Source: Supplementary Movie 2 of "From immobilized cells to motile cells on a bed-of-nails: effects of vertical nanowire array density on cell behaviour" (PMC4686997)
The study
The authors culture L929 mouse fibroblasts on gallium phosphide (GaP) substrates carrying vertical nanowires (4 µm long, 80 nm in diameter) at 0.1, 1 or 4 nanowires per µm², and on flat polystyrene and flat GaP controls. They test how nanowire density affects migration, division and morphology.

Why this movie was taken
It is the flat GaP control (label: "L929 on GaP control"), the same material without nanowires. Cells were seeded at 15000 per cm² and the sealed flask was moved directly to a phase holographic microscope at 37 °C. Imaging is label-free (633 nm laser); cells appear bright on grey. Green marks and lines are the tracking overlay: each tracked cell's centre of mass and its path. Single panel. Images were saved every 5 min; the printed clock runs from 00:00 to 20:04 (hh:mm) over 231 frames. A scale bar is drawn, but its length is not given in the available text; cell diameter is about 25 µm.

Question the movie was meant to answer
How do the cells behave on flat GaP over about 20 h, and how far, if at all, does each one move?

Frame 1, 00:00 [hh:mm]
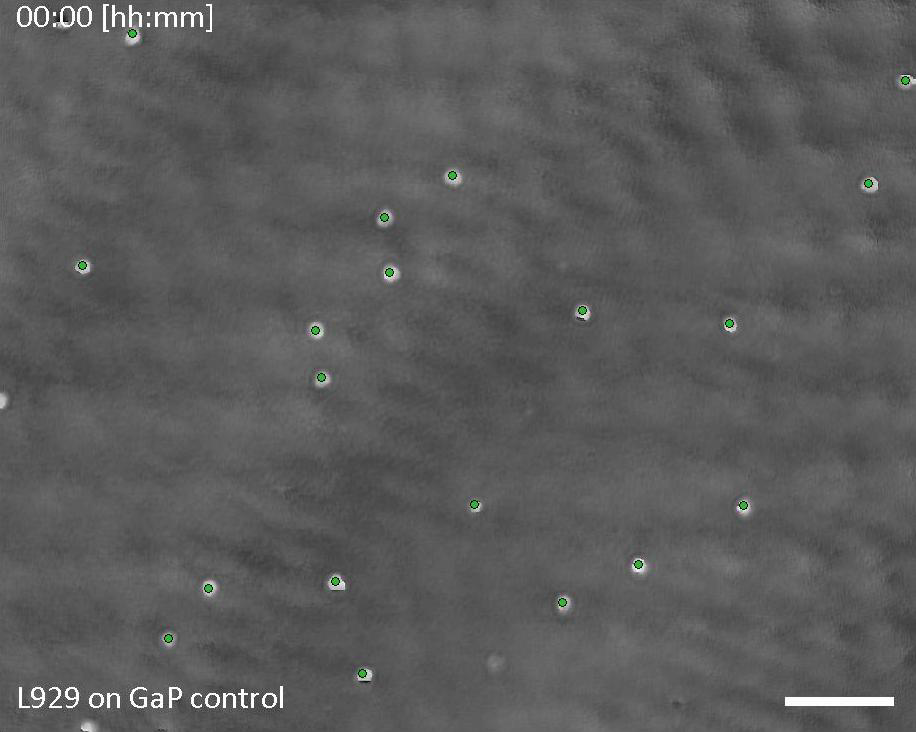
These L929 fibroblasts have only just been seeded and are still rounded, at the start of adhering to flat GaP. A detached fibroblast is held nearly spherical by cortical actomyosin tension. In culture generally, it settles onto serum and matrix proteins adsorbed to the substrate and binds them through integrins. Actin polymerisation then pushes out lamellipodia while adhesions form beneath them, so the cell flattens. Migration needs the same machinery made asymmetric, with protrusion and new adhesion at the front, and myosin contraction and adhesion release at the rear. The cell also grows and, about once a day, rounds up to divide.

Contrast here is optical phase delay, which rises with cell thickness and refractive index, so the small, bright, compact discs fit tall, unspread cells. None shows a clear lamella or tail, and I cannot tell from one frame which are already attached. The nineteen or so tracked cells sit apart, most several diameters from a neighbour, so early movement should reflect cell–substrate interaction more than contact or crowding. No paths have accumulated yet.

Without nanowires, this surface tests whether GaP itself permits spreading, migration and division, giving the baseline for judging the effect of nanowire density.

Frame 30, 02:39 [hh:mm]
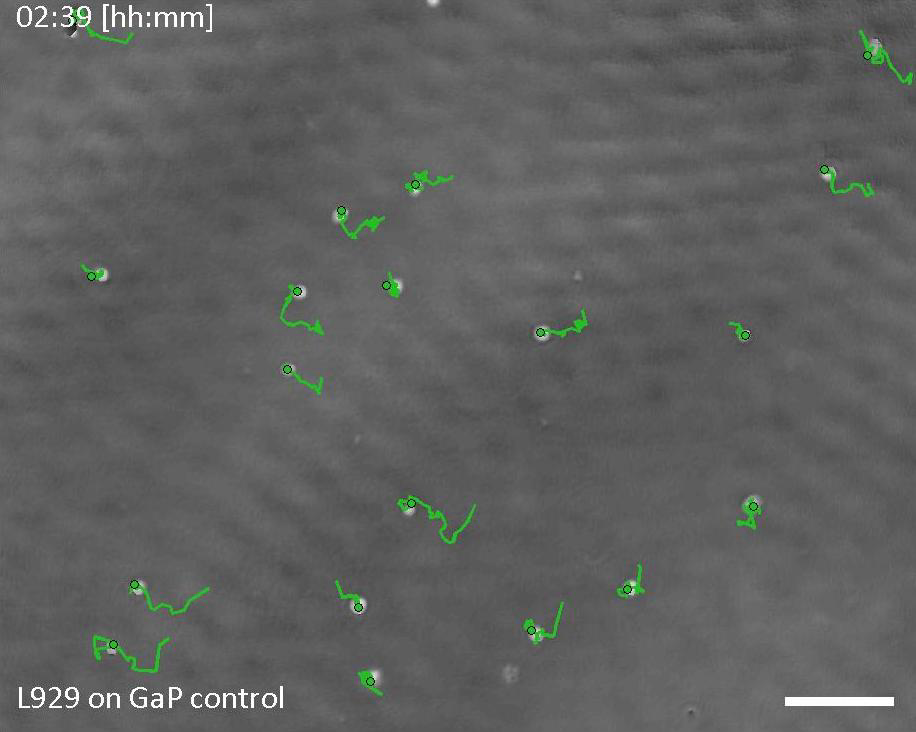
Most of these fibroblasts are probably still weakly held and only now anchoring to GaP. Several shift two to five cell diameters while staying compact and rounded, mostly toward the same side, and cover most of that distance by about 01:20. Afterwards many hold nearly still or move only locally. I see no lamella, tail or division, so early travel looks more like passive rolling or convection of loosely attached cells than crawling, although thin protrusions could escape this contrast. In adhesion generally, strengthening integrin–actin links would produce such slowing.

The whole field also shifts by about one cell diameter early on, carrying debris with it. Two tracked cells match that shift, so they have essentially stayed put, whereas the long movers travelled relative to the surface. Variation between neighbours probably reflects how firmly each is attached. The halos near 00:59 and the later dimming are focus changes, and the smallest path kinks may be tracking error, so neither indicates spreading.

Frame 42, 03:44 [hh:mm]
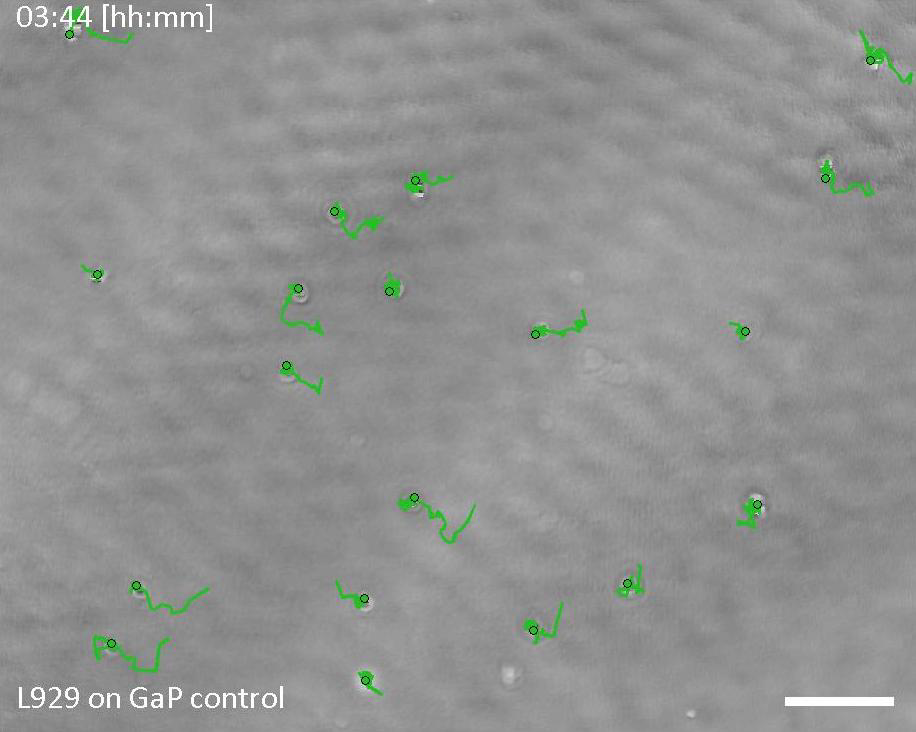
The fibroblasts are now staying in place: over this hour all nineteen tracked cells end within about half a cell diameter of where they began. Their paths thicken into small local clusters instead of extending, and the marker often sits beside the cell body, so much of this jitter is probably tracking error and not stepping.

Growing integrin-based anchorage would explain the stillness. So would the end of convection as the flask warmed through, since a loosely settled cell also stays put in still medium. The frames cannot separate the two.

One cell, the lowest of the lower group, has probably begun to flatten. It was a sharp disc until about 02:54, and from about 03:29 it is a wider, dimmer, smooth-edged body while the cell above it stays compact with sharp rings, so a focus change of the whole field does not explain it. The other bodies remain compact, with no clear lamella or tail, and no cell divides. L929 cells are slow spreaders, needing 8–10 h in other work (PMC4229650), so compact bodies at this age are not surprising. The general fading around 02:49–03:04 coincides with phase-reconstruction errors and reverses, so it does not indicate flattening.

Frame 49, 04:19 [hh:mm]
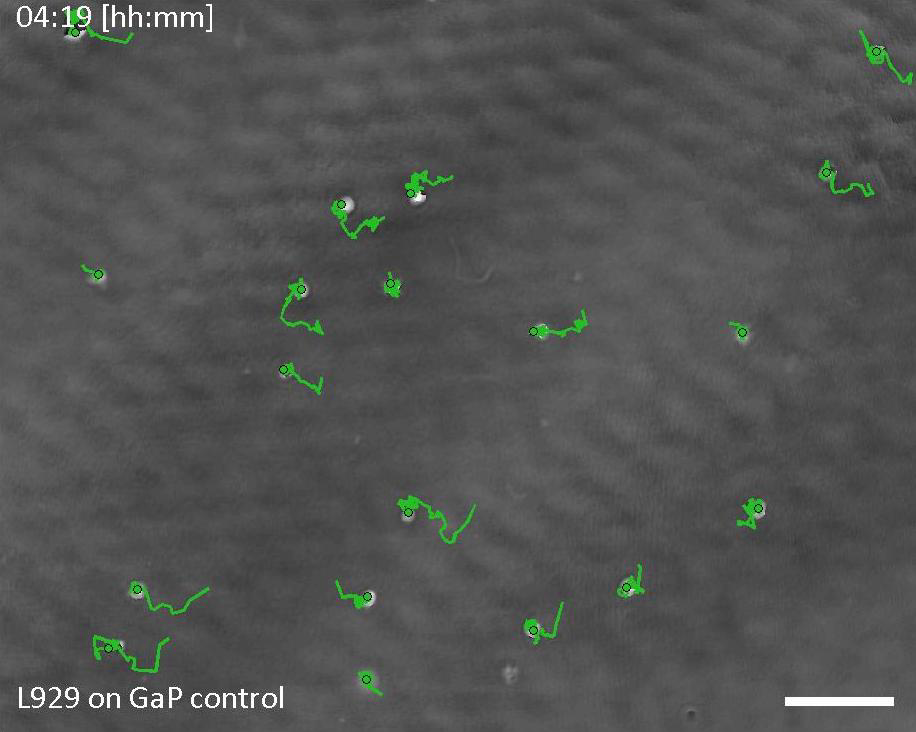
The fibroblasts remain in place and mostly rounded, with no sign yet that spreading has turned into crawling. All nineteen tracked cells finish this 35 min within less than about one cell diameter of where they started. The markers hop back and forth around bodies that hardly move, so no cell shows the sustained, directed displacement expected of a polarised front and rear. An untracked body among the lower cells also keeps its position, so no shift of the whole field is masking movement.

The lowest cell is the exception in shape: it stays about one and a half times as wide as at landing and much dimmer, as expected if the same cell volume is spread into a lower body. Several other cells turn partly dark and then bright again within minutes, too fast and too reversible for flattening and re-rounding. Phase-reconstruction errors probably cause this. Such errors are common where thickness changes steeply, which would fit bodies that are still tall. The two neighbours that look brightest at 04:19 are therefore not evidence of mitotic rounding, and no cell divides.

For the compact cells, persistent stillness is compatible with firm anchorage, but they could also be alive and only weakly attached, or failing to spread; these frames cannot decide.

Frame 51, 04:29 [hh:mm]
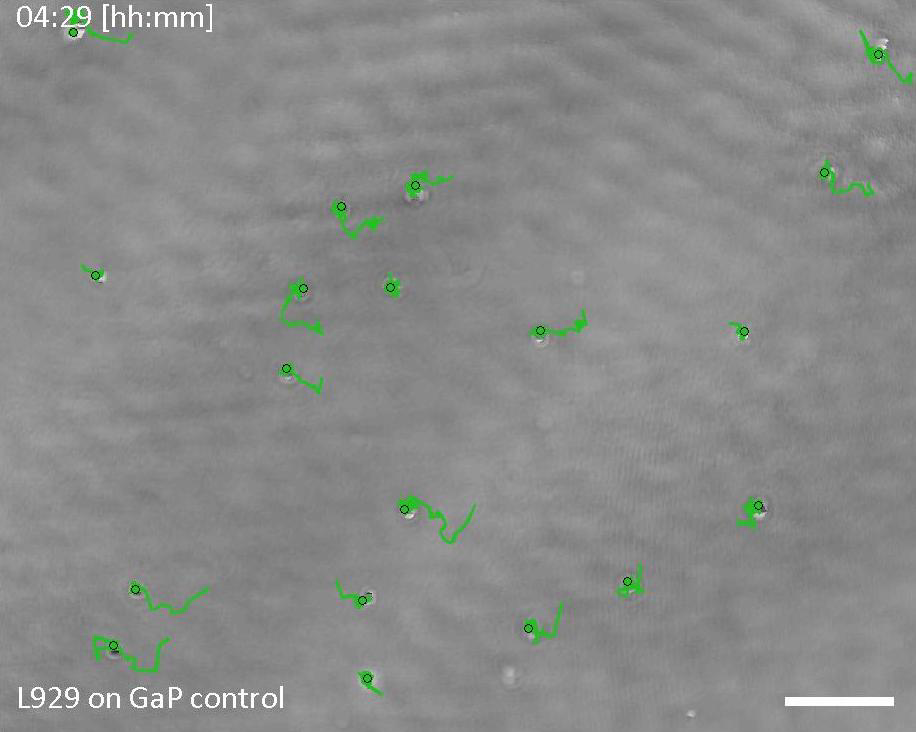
The fibroblasts continue to sit where they settled, with no crawling, spreading or division over these 10 min. All nineteen tracked cells stay within about half a cell diameter, and where a marker hops, as on the upper of the two formerly brightest neighbours, the body beneath it barely moves.

The bodies lose brightness between 04:24 and 04:29, and several now look like pale discs or rings. If the cells were flattening, each should thin and widen at its own pace. Instead the change is abrupt and nearly simultaneous, the background brightens with it, and a small untracked particle turns from dark to bright. A shift in focus or phase reconstruction is therefore the likelier cause, and the irregular bright fleck beside the cell at the upper right edge cannot be taken as a bleb or lamella.

Ten minutes is short for fibroblast migration, so this stillness adds little evidence for or against firm adhesion.

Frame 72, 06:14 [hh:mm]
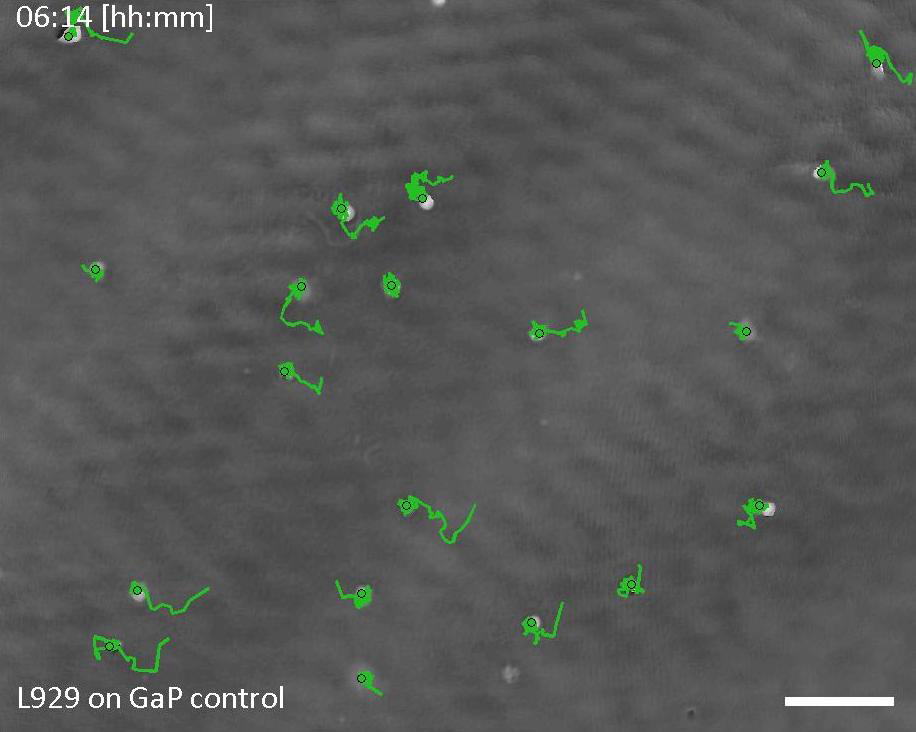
Most of the fibroblasts remain tall and compact and keep to their landing sites for another 105 min, but two are probably flattening. The lowest cell is still a broad, dim body about one and a half times or more its landing width, now persistent for nearly three hours. The cell right of centre has become softer and slightly drawn out by 06:14, although its edge is too faint to call a lamella. Neither crawls.

Most cells end within about half a body diameter of their starting points. The upper cell whose neighbour lies just beside it shifts furthest, by up to one diameter, but it moves back and forth on the way. That suits local rocking or tracking error better than sustained polarised migration.

Several bodies, including this pair, are compact and bright again at 06:14 after passing through pale and dark states, which supports reading the earlier fading as optical. No tracked cell splits, so the brightness is not evidence of mitosis.

A faint streak now extends from the cell below the upper right edge cell. It could be a thin protrusion, but a fringe is equally possible unless it persists. L929 cells took 8–10 h to spread in other work, on coated and uncoated surfaces alike (PMC4229650), so compact bodies at six hours need not mean poor adhesion or lost viability.

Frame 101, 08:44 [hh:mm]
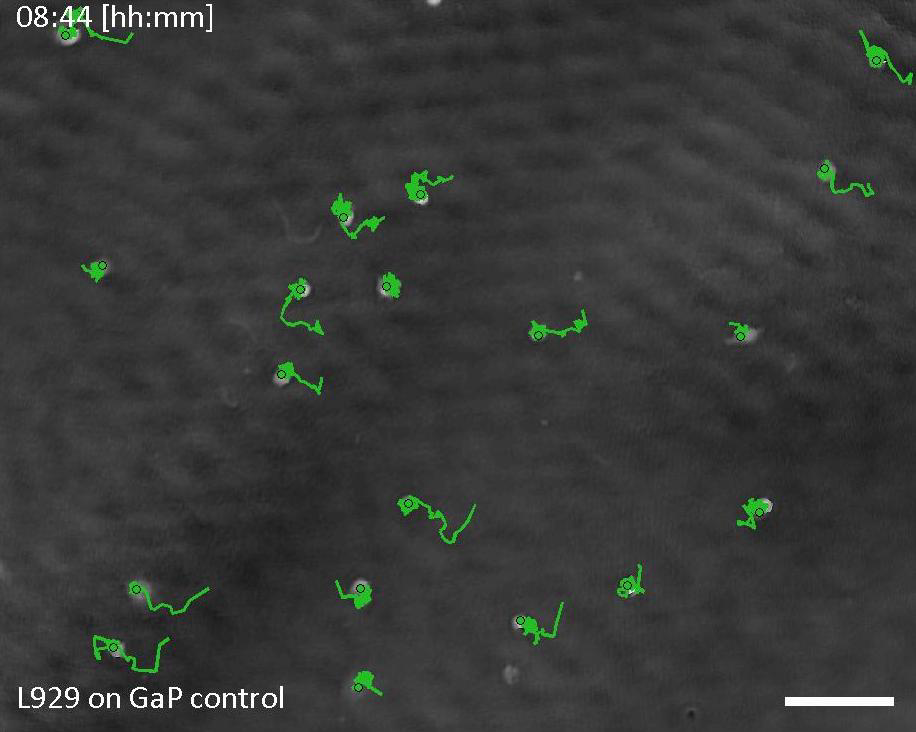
One fibroblast, the cell right of centre, is now spreading, and it does so by extending and withdrawing. It is pointed at about 07:24, nearly round again by 07:54, and from about 08:09 it is drawn out into a spindle with a taper on each side, roughly two landing diameters long at 08:29 and still tapered at 08:44. Local actin-driven protrusion over new integrin adhesions would produce this. The tapers persist through successive views while neighbours stay round, so a focus shift or a single reconstruction fault does not explain them, and their breadth argues against simple blebbing. This cell is therefore alive and adherent. The lowest cell also remains broad and dim, consistent with an earlier, more even flattening.

The streak beside the cell below the upper right edge cell had gone by 06:44, so it gives no support for a lasting protrusion.

All nineteen tracked cells finish this two and a half hours within about half a body diameter of where they began, and none divides: spreading has begun without travel. The banded phase errors in the lower right cell suggest it is still tall. Nearly nine hours on, most other cells are compact, settled and not crawling.

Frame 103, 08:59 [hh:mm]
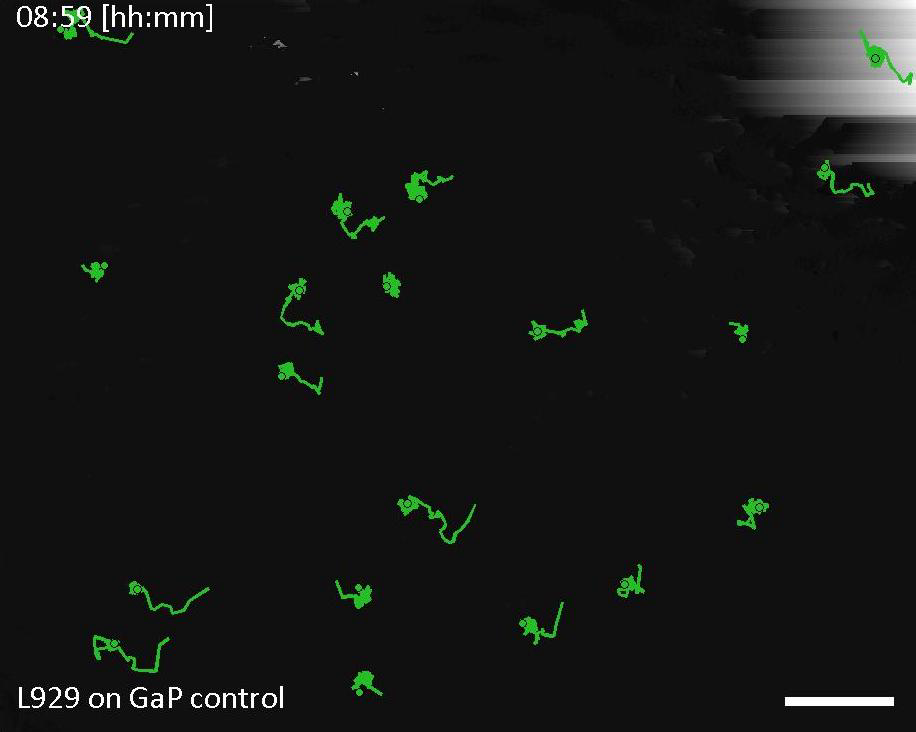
The fibroblast right of centre is still not round five minutes later, which strengthens the evidence that it is spreading. At 08:49 its extension on the far side is less distinct, while the opposite one is a broader taper continuous with the body. Protrusions that form and withdraw as actin pushes and weak adhesions fail would remodel like this, but the marker does not advance with the taper, so this is not yet crawling. The lowest cell is still broad and dim; most other cells that can be made out at 08:49 remain compact, all are in place, and none divides.

At 08:59 the phase reconstruction fails: every cell body disappears along with the background, and a saturated block covers the upper right edge cell. The loss is therefore not detachment, flattening or death. The markers stay near their earlier positions, but with no bodies beneath them they cannot confirm stillness, and whether the taper persists must wait for a readable view.

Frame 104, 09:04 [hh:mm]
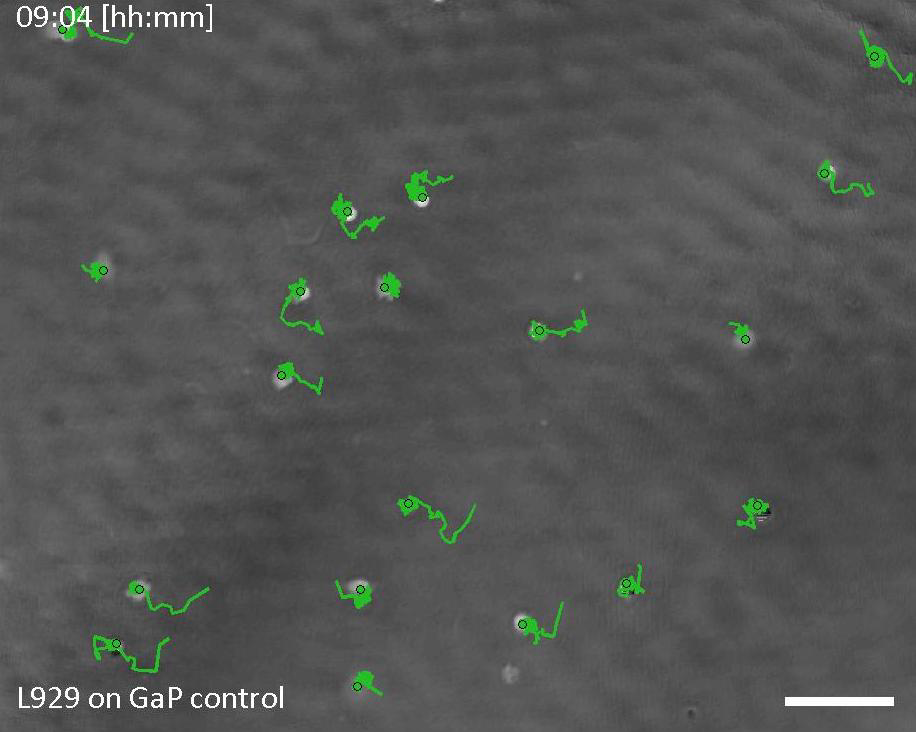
The fibroblasts are again visible at their landing sites, so the blackout did not reflect detachment or death. Bodies lie at or beside most markers, and all nineteen markers stay within about half a cell diameter of their previous positions. The cell at the upper right edge is the least certain, because little body can be seen around its marker.

The fibroblast right of centre has withdrawn its tapers but has not gone back to its landing shape: it is a broad, soft-edged body, about 1.4 times its early diameter. Its long protrusions probably retracted because their adhesions failed to hold against cortical tension, while the rest of the cell stayed spread. Switching between a spindle and a broad disc is what a weakly polarised, weakly held fibroblast would do, though adhesions are not visible here.

The lowest cell remains broad and dim too. Most readable cells are still compact, and the lower right cell again shows banded phase errors, consistent with a tall body. No cell divides or crawls, so adhesion strength, and the viability of the compact cells, remain unresolved.

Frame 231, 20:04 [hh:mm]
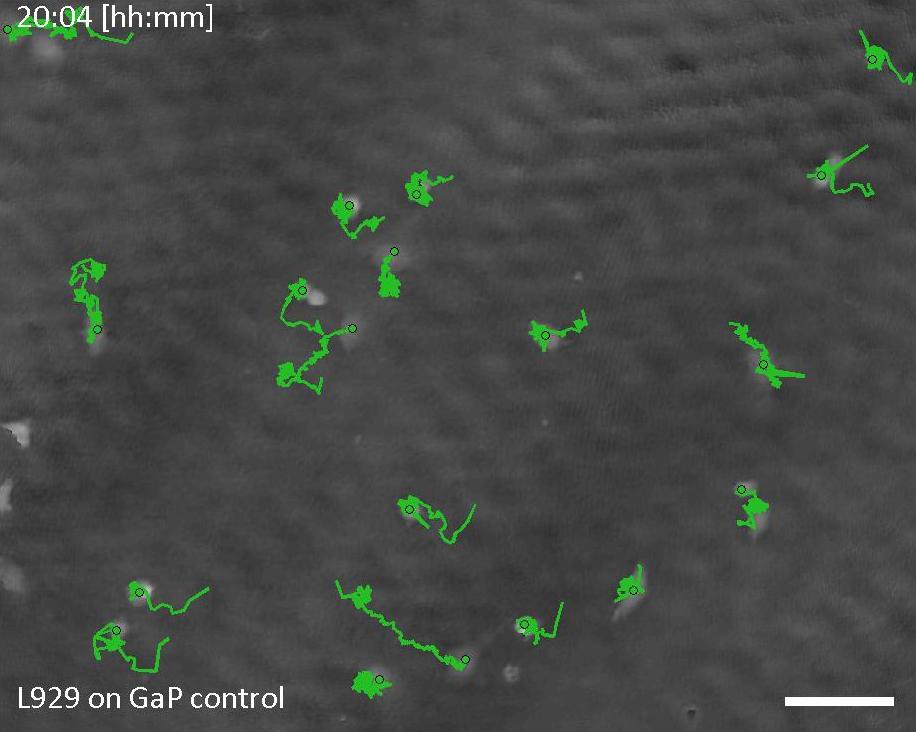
A subset of these fibroblasts has spread and crawled and others have divided, so flat GaP permits all three, slowly and unevenly. The leftmost mid-field cell and one lower-group cell set off at about 10:40. The latter travels about seven landing diameters net, fastest at roughly 0.8 diameter per hour. The right-of-centre cell follows by about 11:15, advances about three diameters by 16:00, then reverses halfway. The lower left-centre cell leaves by about 14:00 and covers nearly five; the leftmost ends over three away. The cell just below the upper pair fans out and moves two diameters only after about 17:50. Bodies broaden and taper while debris stays fixed, which fits actin-driven crawling, not drift.

Three compact tracked cells each become two lasting, adjacent bodies within minutes, with no neighbour approaching: the lower right cell at 13:09–13:19, the upper left-centre cell at about 18:09–18:34, and the cell below the upper right edge cell at about 18:39–18:49. Cytokinesis is the likeliest reading, although chromosomes are not visible. An untracked cell entering at the left edge rounds up, splits at 16:04–16:14, and its daughters become angular within an hour.

By 20:04 one lower right daughter is elongated. Its lower neighbour, spread since about 15:30, has barely moved, so spreading need not produce travel. Most others end within about a diameter. The straight path spikes are one-frame tracking jumps.

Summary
Newly seeded fibroblasts must bind adsorbed proteins through integrins, flatten by actin protrusion, then polarise before they can crawl. On flat GaP this was slow and uneven. By about 01:20 many rounded cells had shifted two to five diameters to the same side, beyond a field shift of about one diameter. They were probably rolling or carried by convection. From 02:39 to 09:04 the tracked cells stayed close to their landing sites, mostly compact; general fading and the 08:59 blackout were optical. Spreading nevertheless began in this period: the lowest cell turned broad and dim from about 03:29, and the cell right of centre extended and withdrew tapers from about 07:24. Crawling started at about 10:40 in two cells and between about 11:15 and 18:00 in three more, in different directions, while debris stayed fixed. Three compact tracked cells and one untracked edge cell each split in two between 13:09 and 18:49, most likely by division. Actin-driven protrusion with rear release is the likely crawling mechanism, though neither was resolved.

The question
Largely answered. Flat GaP permits attachment, spreading, migration and, very probably, division, but most cells move little. Between 09:04 and 20:04 the furthest mover, in the lower group, travelled about seven landing diameters net (roughly 15 µm/h if a landed cell is 25 µm across). The lower left-centre cell moved nearly five, the leftmost mid-field cell just over three, and the cell below the upper pair two. The cell right of centre reached about three, then turned back and ended under two from its 09:04 position. Most of the rest ended within about one diameter. The top left marker moved about three, but no longer sits on a clear body. Total path length overstates crawling, because it includes early passive travel, marker jitter and one-frame jumps; it also includes a marker settling on one daughter.

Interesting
First, crawling began at widely different times although all cells share one surface. Slow spreading is typical of L929, 8–10 h in other work (PMC4229650), but in this study's polystyrene control several cells were already spread by 04:10–05:50, so flat GaP may add delay. An earlier study by this laboratory found greater motility on flat GaP than on polystyrene and suggested poor adhesion to its smooth surface (PMC4282547). Weak adhesion could explain both the early sliding and the late spreading here. I am confident of the variation, not its cause. Fibronectin-coated GaP with adhesion reporters would test this.

Second, the cells that divided were compact ones that had hardly travelled, and none of the far movers divided. The dividing cells may have been seeded late in the cell cycle and so needed little new spreading to finish it. Confidence in the splits is high, because the daughters persist side by side and divisions on polystyrene look the same; confidence in the explanation is low. Cell-cycle and histone reporters would test it.

Third, spreading and travel were separable. The lowest cell stayed broad for over 16 h and moved little more than one diameter, and the elongated lower right cell, spread from about 15:30, barely moved. They may lack a stable front, or strong adhesions may hold them. Confidence is moderate, from two cells. Paxillin and actin imaging, with traction measurements, could distinguish these.

